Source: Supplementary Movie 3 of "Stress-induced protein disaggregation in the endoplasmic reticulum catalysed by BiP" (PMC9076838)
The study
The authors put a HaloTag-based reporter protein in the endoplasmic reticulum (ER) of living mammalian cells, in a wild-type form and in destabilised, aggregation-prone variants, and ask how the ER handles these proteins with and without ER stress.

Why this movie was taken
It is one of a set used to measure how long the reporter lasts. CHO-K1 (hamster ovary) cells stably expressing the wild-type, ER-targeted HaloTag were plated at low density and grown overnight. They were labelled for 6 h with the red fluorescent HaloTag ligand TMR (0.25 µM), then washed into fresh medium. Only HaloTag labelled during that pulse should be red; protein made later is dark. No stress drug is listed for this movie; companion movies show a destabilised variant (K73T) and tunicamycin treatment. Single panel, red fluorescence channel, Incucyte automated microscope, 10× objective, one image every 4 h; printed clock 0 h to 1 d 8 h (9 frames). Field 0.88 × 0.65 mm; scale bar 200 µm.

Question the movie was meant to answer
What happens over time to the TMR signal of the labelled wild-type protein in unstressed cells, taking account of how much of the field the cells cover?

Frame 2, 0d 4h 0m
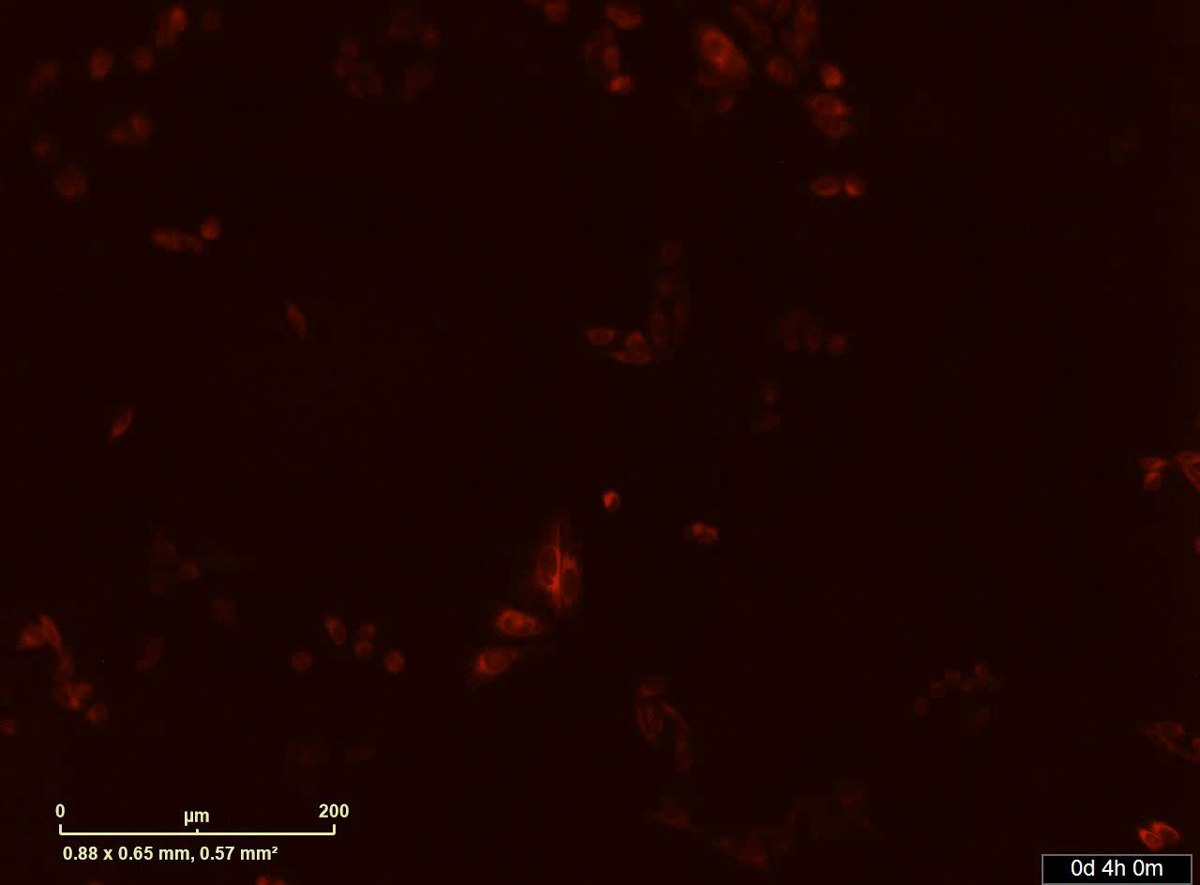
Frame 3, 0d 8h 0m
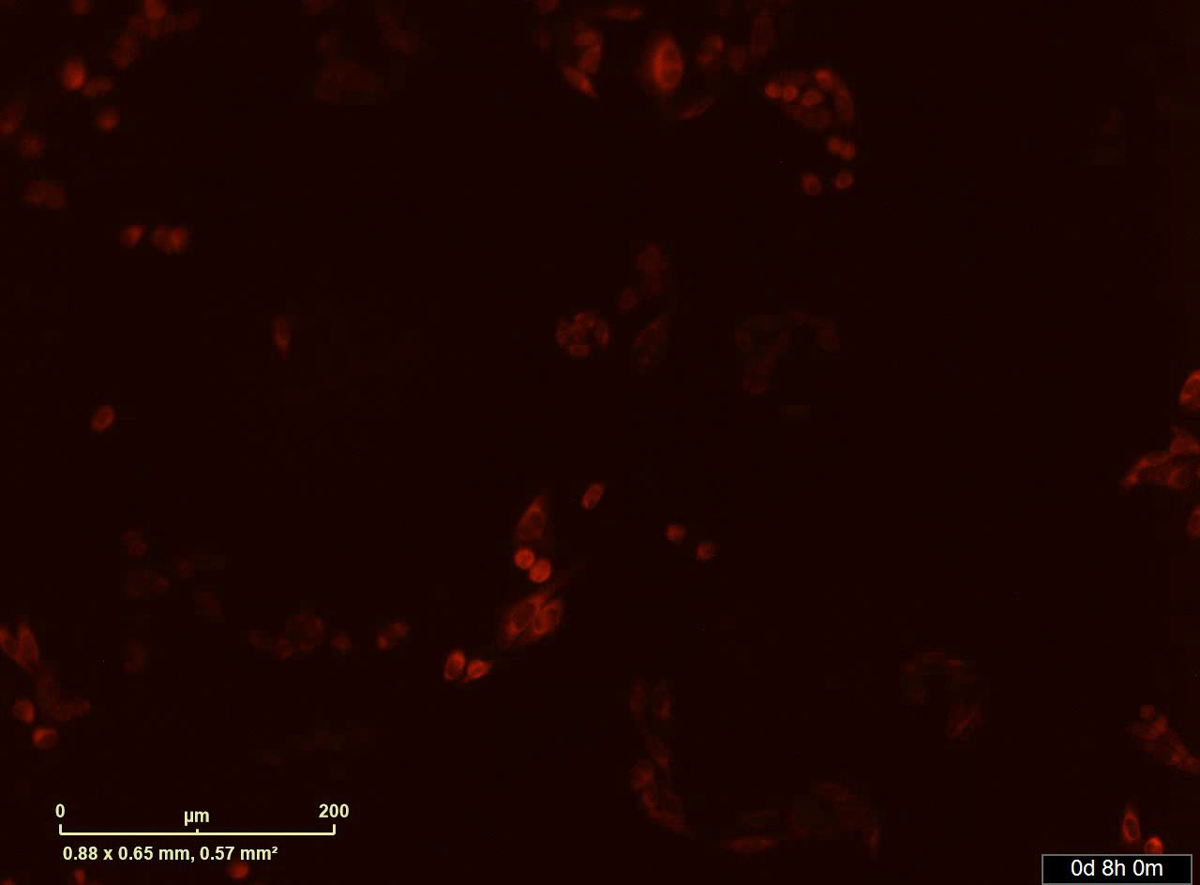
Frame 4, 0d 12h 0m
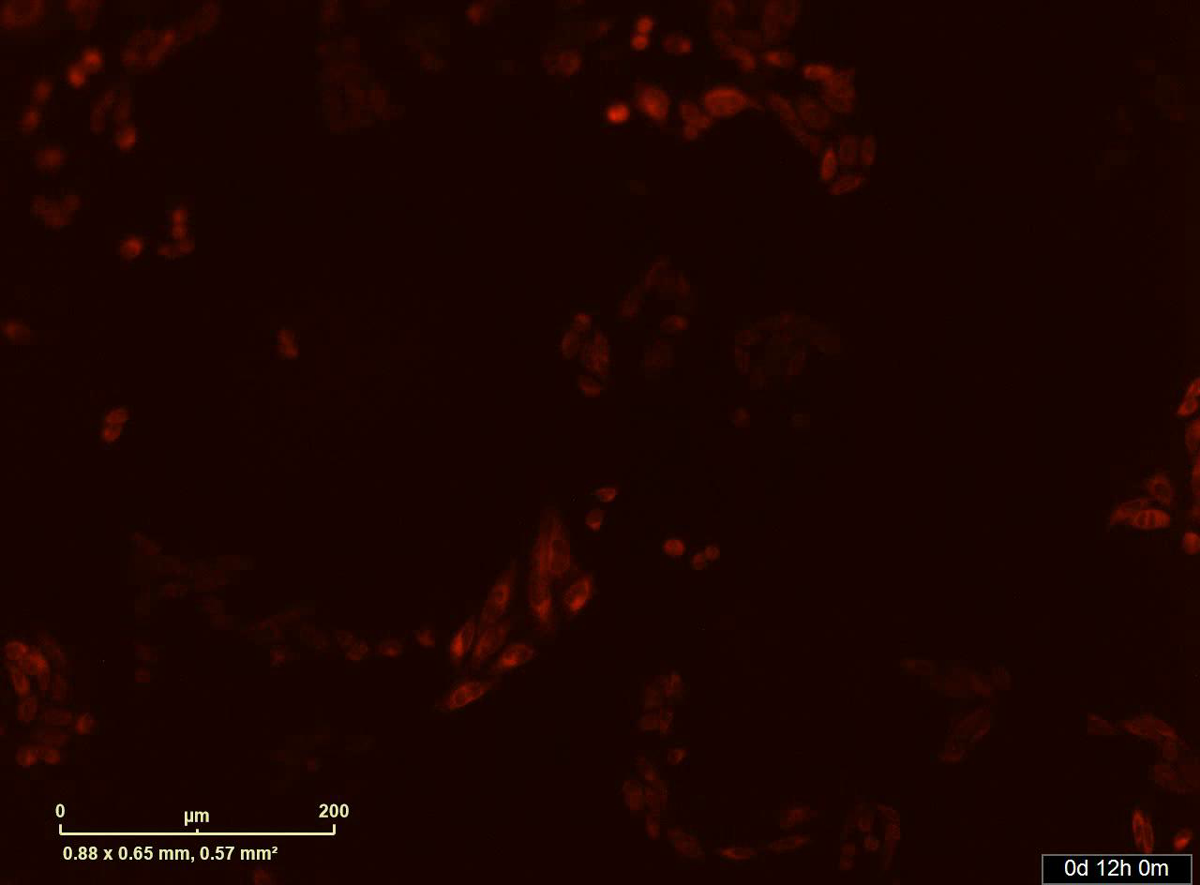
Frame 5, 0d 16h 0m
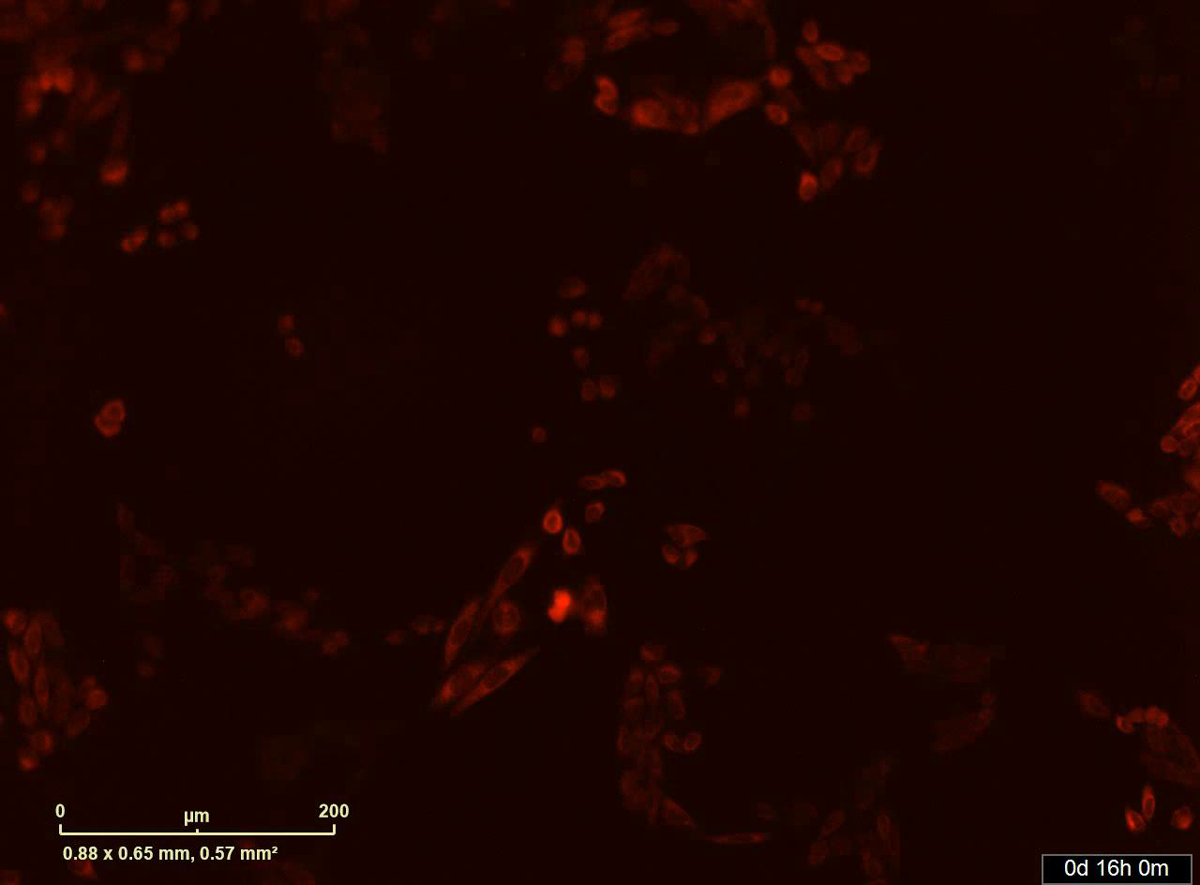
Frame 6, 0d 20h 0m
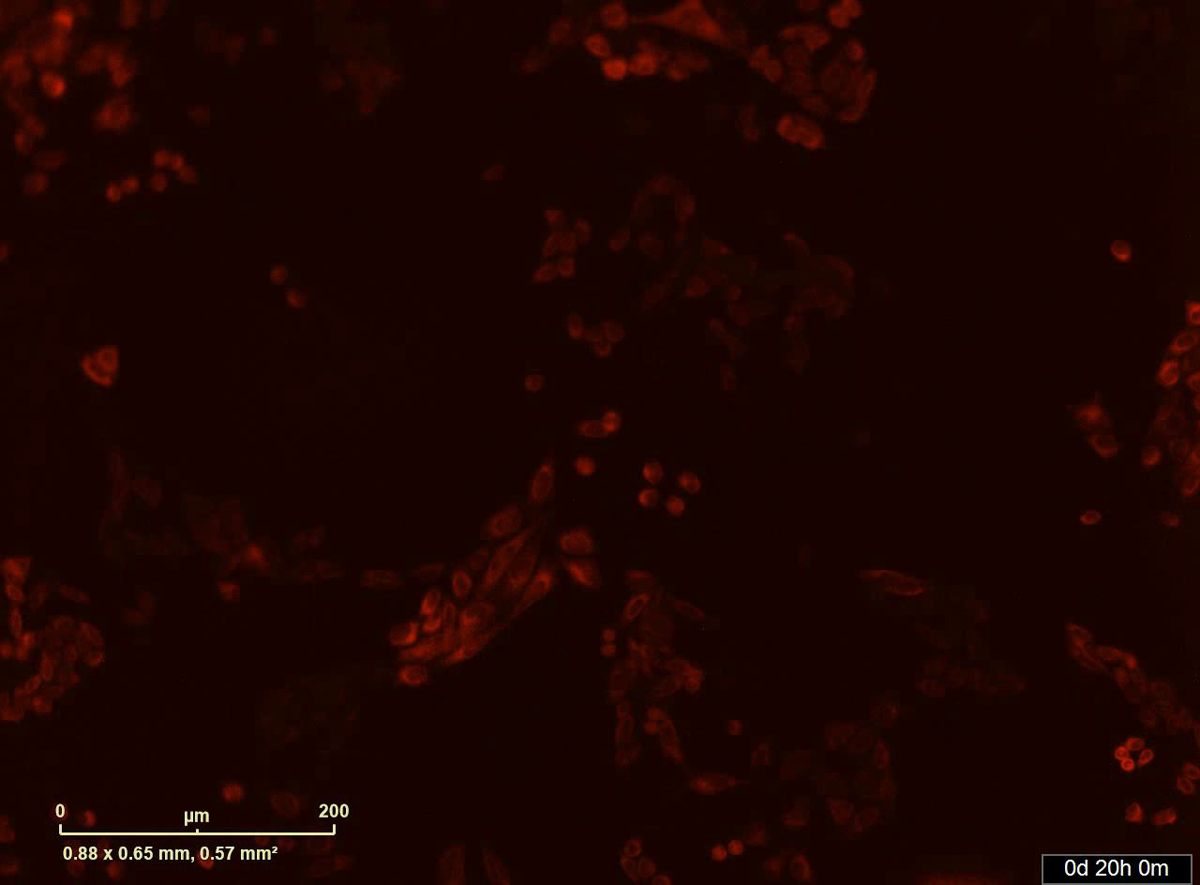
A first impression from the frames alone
A supposedly sealed, pulse-labelled cohort gains TMR signal as cells grow. Seen: total displayed light rises four- to fivefold over 32 h while covered area rises about sixfold. The isolated left family gains about fivefold by 24 h, each of its four cells then holding about what the single cell held at 8 h. Known: a covalently marked, washed cohort can only be kept, lost or shared, so its total should not rise. Inference: retained ligand keeps labelling new HaloTag. Alternatives are growth-scaled autofluorescence, flattening into focus, or display and background processing. Arrivals are unlikely for an isolated family.

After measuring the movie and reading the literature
Pulse-labelled cell families gain label while dividing
Cells dyed once and then washed should only share out or lose their dyed protein as they divide, yet in two unstressed movies 10 of 12 separately measured cell groups gained total dye signal within 16 hours, so the dye was probably still marking new protein, although that cause was not tested.

The cause cannot be tested here: there is no blocker, cycloheximide or parental-cell image, and the published L172Q curve speaks against the favoured cause. What can be tested is whether the total rises, and in the two untreated fields it does.

A cell dyed in one pulse and washed holds a fixed stock of red protein. Division splits it and degradation shrinks it. At far left, a lone cell at 8 h becomes four at 24 h and seven or eight at 32 h, while the family total goes from 20.9k to 89.3k to 104k. A second isolated family gains 3.75-fold in 20 h. With groups chosen automatically, 4 of 5 here and 6 of 7 in untreated K73T gain more than 1.2-fold in 16 h; one is flat and one falls. Some of those territories may include arrivals. Field-wide, light rises 4.65-fold and area 6.1-fold.

For the left family, pixel values at 8 and 32 h are nearly alike while area rises fivefold, so no fixed display curve explains it. Subtracting dim-object brightness leaves the ratio unchanged.

The tunicamycin movies are mixed. With K73T only 3 of 16 groups gain, and a bright group doubles in number with a flat total, so a conserved pool is measurable. With WT, 4 of 6 groups still gain, modestly. This could mean reduced synthesis, or a wash that differed between wells.

The paper contains the result without stating it. A doubling time of 11.2 h and a WT intensity-per-confluence half-life of 41 h require a 4.2-fold rise by 32 h. The Methods divide by confluence to correct for sharing between daughters, but sharing does not change a total. At 40 h a sealed, undegraded pool would read about 0.08; WT and K73T read near 0.4 and M21KF86L near 0.18, but L172Q about 0.01.

Leftover ligand labelling new HaloTag is the likeliest cause (0.58): the hazard is documented in PMC7255903 and the reaction is fast enough. L172Q is the main obstacle, since persistent ligand in every well should have held it up.

So the gain is seen, its cause is inferred, and the hazard is known. What is new is local: the WT and K73T half-lives may not measure degradation alone. The disaggregation result is not tested.

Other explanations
1. Autofluorescence growing with cell mass (0.14). For: no parental-cell image. Against: family brightness differs several-fold; subtracting dim-object level leaves about 5x; L172Q reaches about 0. May inflate the dimmest clones.

2. Display, background subtraction or object filtering (0.09). For: only display frames, background pinned at 23. Against: gamma test (left family only); box sum agrees; Movie 4 groups are flat under the same export.

3. Flattening or coming into focus (0.10). For: at 4 h the left cell is thin and blurred; one Movie 2 group jumps fivefold in one interval. Against: the left cell is sharp by 8 h, and focus cannot give a steady rise over three divisions.

4. Cells arriving (0.04 for the two followed families; larger for automatic groups and the field). Against: the left family sits on empty ground through 28 h.

5. Transfer of label between cells (0.03) or release from dye quenching (0.02). Against: isolated clone, ER ring; would have to repeat at each division.

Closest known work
Nearest: PMC7255903 (opened, passages; non-fluorescent HaloTag blocker). It states that residual ligand survives washing and that residual or trapped dye confounds synthesis and half-life measurements. Same hazard. Different: HEK cells and neurons, mainly unfilled sites caught by a second dye. What is left as new: clonal and field-wide gain in one published single-dye turnover data set, and its mismatch with that paper's doubling time.
PMC8388125 (opened, passages): labelling kinetics; supports feasibility only.
PMC12221288 (opened, passages): HaloTag pulse-chase in worms with washes and a no-ligand control; cites the blocker paper; no rise in total in passages read.
PMC5613076 (not opened, abstract): non-fluorescent ligand to exclude labelling of new protein.
PMC13214050 (not opened, abstract): pulse-chase analyses rest on assumptions such as immediate labelling.
My searches found no comment on this data set.

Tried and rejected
Per-frame display scaling: background mode constant, gamma test leaves 5x. Saturation: at most 40 pixels. Threshold: cut-offs 4 and 8 and an unthresholded box agree. Choosing only favourable families: replaced by automatic selection, 10 of 12. Tunicamycin as a clean negative: rejected; Movie 5 4 of 6 groups and one group 1.9x by 24-28 h gain. Movie 4 late frames: a 72-pixel field shift clipped the box, and the apparent fall to 220-263k was wrong; redrawn totals are 335-388k, with a bright round object entering at 32 h. The Movie 5 box was also redrawn. Movie 1 not opened: 3D FLIM image, not turnover.

